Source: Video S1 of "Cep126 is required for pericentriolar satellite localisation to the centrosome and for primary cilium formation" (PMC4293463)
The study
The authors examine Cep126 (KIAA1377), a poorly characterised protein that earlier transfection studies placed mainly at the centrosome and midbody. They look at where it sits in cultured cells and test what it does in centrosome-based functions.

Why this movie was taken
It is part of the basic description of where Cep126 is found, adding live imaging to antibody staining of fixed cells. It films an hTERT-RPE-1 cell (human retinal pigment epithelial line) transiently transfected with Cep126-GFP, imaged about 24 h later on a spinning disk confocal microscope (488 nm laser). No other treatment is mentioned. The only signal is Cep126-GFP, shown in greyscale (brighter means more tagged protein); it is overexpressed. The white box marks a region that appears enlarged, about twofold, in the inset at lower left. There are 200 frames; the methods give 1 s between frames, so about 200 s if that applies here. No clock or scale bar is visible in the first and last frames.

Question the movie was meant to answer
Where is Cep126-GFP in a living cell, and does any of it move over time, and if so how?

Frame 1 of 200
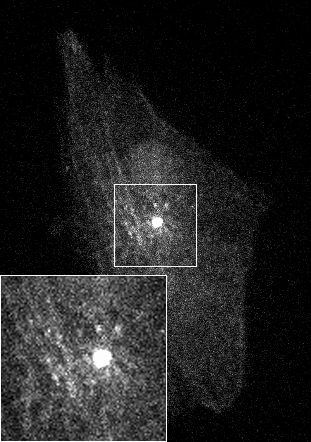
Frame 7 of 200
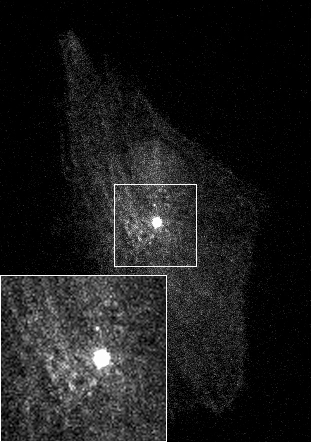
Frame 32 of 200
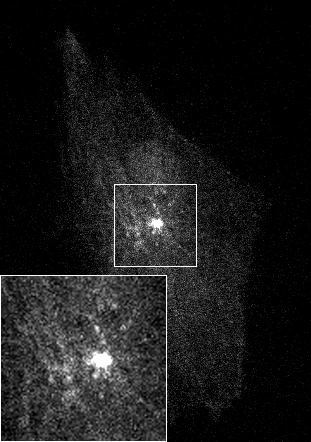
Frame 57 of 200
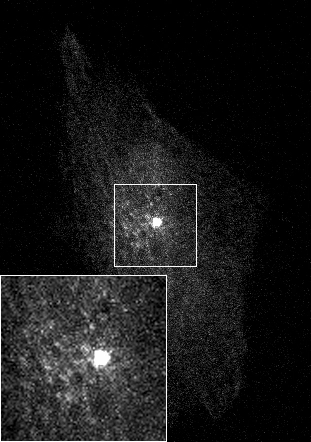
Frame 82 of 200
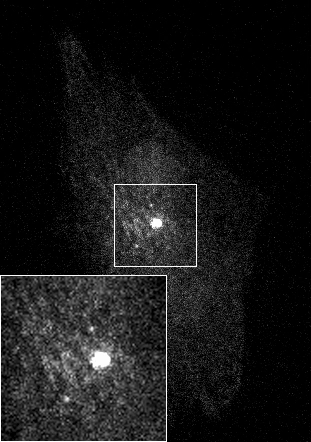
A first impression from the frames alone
The tethered assembly may belong to the parallel flank filaments rather than a filament pivoting at the centrosome. Seen: the assembly stays about 1.6 to 1.8 focus-widths from the centrosome throughout. Its bearing swings toward the flank from about frame 40 to 95, yet its tail keeps nearly the same tilt (for example frames 23, 46, 69, 97, 182 and 188). Early on, the tail does not point along the line to the centrosome, and by eye its tilt resembles that of the flank rows (for example the line at frame 114). Inference: a rigid microtubule pivoting at the centrosome should rotate the tail by about as much as the bearing. A fixed tilt with sideways displacement fits better with a particle on a long-axis filament that bends or slides sideways as it passes the centrosome. This weakens the summary's pivoting-microtubule reading and suggests two filament systems overlap next to the centrosome.

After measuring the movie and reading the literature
Labelled dot slides sideways without its thread rotating
In one cell, a dot of tagged Cep126 about 3 micrometres from the centrosome shifts sideways with its faint thread while the thread hardly turns, which rules out a stiff rod swinging about the centrosome but does not show whether the fibre carrying it is attached there.

This rests on one assembly in one cell, and two decisive tests cannot be run here: no microtubule or centriole marker was imaged, and the centrosome is saturated. What the fibre is, and whether it is attached, are untested.

The first reader's observation is right. A Cep126-GFP assembly stays about 3 um from the centrosome in 20 of 20 time bins. Its bearing swings from about -7 to -19 deg and settles near -14 deg, while its tail stays at -27 deg, SD 2.4; 18 of 20 bins lie within 5 deg of the mean. The tail is absent at dummy sites. A stiff rod hinged at the centrosome requires a slope of 1 between tail and bearing; the slope is -0.49 (95% -1.09 to -0.17), and rotations added to the real pictures are recovered. Odd, even and leave-one-out subsets agree, although the second half barely moves and adds little. Tail points shift by 0.76-0.99 px per px of the particle, mostly below the hinge prediction. The flank rows share the tilt.

The rigid pivot is therefore rejected here, but the reader's separate-filament reading is only one survivor. In frames 1-40 signal follows the tail's tilt toward the centrosome's edge, with a collinear ridge beyond it, suggesting a fibre grazing the centrosome. That ridge is supported in 1 of 5 epochs, among other arms. A bent fibre rooted at the centrosome is slightly more likely. A third contribution is new to this check: the cell creeps toward the flank while the centrosome lags. By frames 81-100 the cell has moved about 2.4-4.4 inset px, the centrosome about 1-1.5 and the particle about 7, so lag accounts for perhaps 20-50% of the swing.

The paper reports short-range, two-way Cep126 motion presumably along microtubules; Fig 2B appears to show this cell. It reports no tail or sideways motion in the passages read. Fig S2 shows Cep126-GFP on curved segments both leaving the centrosome and away from it, so either surviving version is plausible.

The nearest opened paper, PMC6776500, tracks RPE1 satellites along microtubules, and PMC4790857 describes microtubules bending between pinning points. What is left as new is one measured example of sideways translation without rotation. Imaging microtubules and a centriole marker at unsaturated exposure in several cells would separate a rooted from a passing fibre.

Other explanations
1) Rigid filament pivoting at the centrosome, about 5%. For: near constant distance. Against: predicts slope 1; found -0.49 (-1.09 to -0.17); tail more than 10 deg off the bearing in 16 of 20 bins.
2) Bent filament rooted or pinned at the centrosome and restrained farther out, about 42%. For: negative slope suggests distal restraint; signal leads toward the halo; constant distance; Fig S2 shows curved Cep126-GFP segments leaving the centrosome; control cells have centrosome-focused microtubules (Fig 5A). Against: early far-side ridge; attachment hidden by saturation.
3) Separate long-axis filament passing beside the centrosome, about 33%. For: shared tilt; early collinear far-side ridge; Fig S2 also shows segments away from the centrosome. Against: ridge in 1 of 5 epochs; chosen after the prediction.
4) Cell drift plus centrosome lag as the sole cause, about 10%. For: all parts move the same way. Against: particle moves about 7 inset px when the cell moves about 2.4-4.4. As a contributor it is measured, not merely possible.
5) Primary cilium, about 4%. For: about 3 um from the centrosome; many RPE1 cells can make cilia after starvation (Fig 7). Against: no starvation stated here, endogenous Cep126 at the base (Fig 1G), tail runs beyond the spot and not from the centrosome early.
6) Texture, compression or other, about 6%. Against: dummy sites lack the peak; tail present in 20 of 20 bins.

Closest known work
Nearest opened: PMC6776500 (passages): in RPE1, GFP-CCDC66 satellites are tracked, most diffusive, a minority directed along SiR-tubulin microtubules. Same line and particle type; different protein, and no sideways carriage in the passages read.
PMC4790857 (passages): microtubules in LLC-PK1 bend by dynein transport toward transient pinning points and a long segment past the pin keeps its direction. Same mechanics; different cell and label.
PMC4293463 (source, passages): along-microtubule motion presumed, not measured.
PMC4441491 (passages): microtubule forces on RPE1 centrosome separation; only background.
Not opened: PMC6125338, PMC5898915 (search listing only).
Left as new: only the measurement that one Cep126 assembly and its thread translate without rotating beside the centrosome. Two Cep126 searches found no later paper on this; the search covers only open titles and abstracts.

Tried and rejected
Second-moment axis (SD 25 deg, unstable). Injected spot and tail at other sites failed: slopes 1, 0 and -0.5 came back as -1.3, -1.5, -1.8, so replaced by rotating real data. Ridge tracking in a window following the particle is biased toward 1, replaced by fixed windows. Ridge at 52 px lost (slope 0.13, r 0.05). Second half alone is uninformative (bearing spans 2.7 deg, slope -1.16). A filament continuous through the centrosome: seen in frames 1-40 only. Repeated frames: none. Bleaching: mean signal 29.8 to 14.5, so late rows are weak. Summed-step registration and direct registration give different final drift; the direct, control-tested values are used.

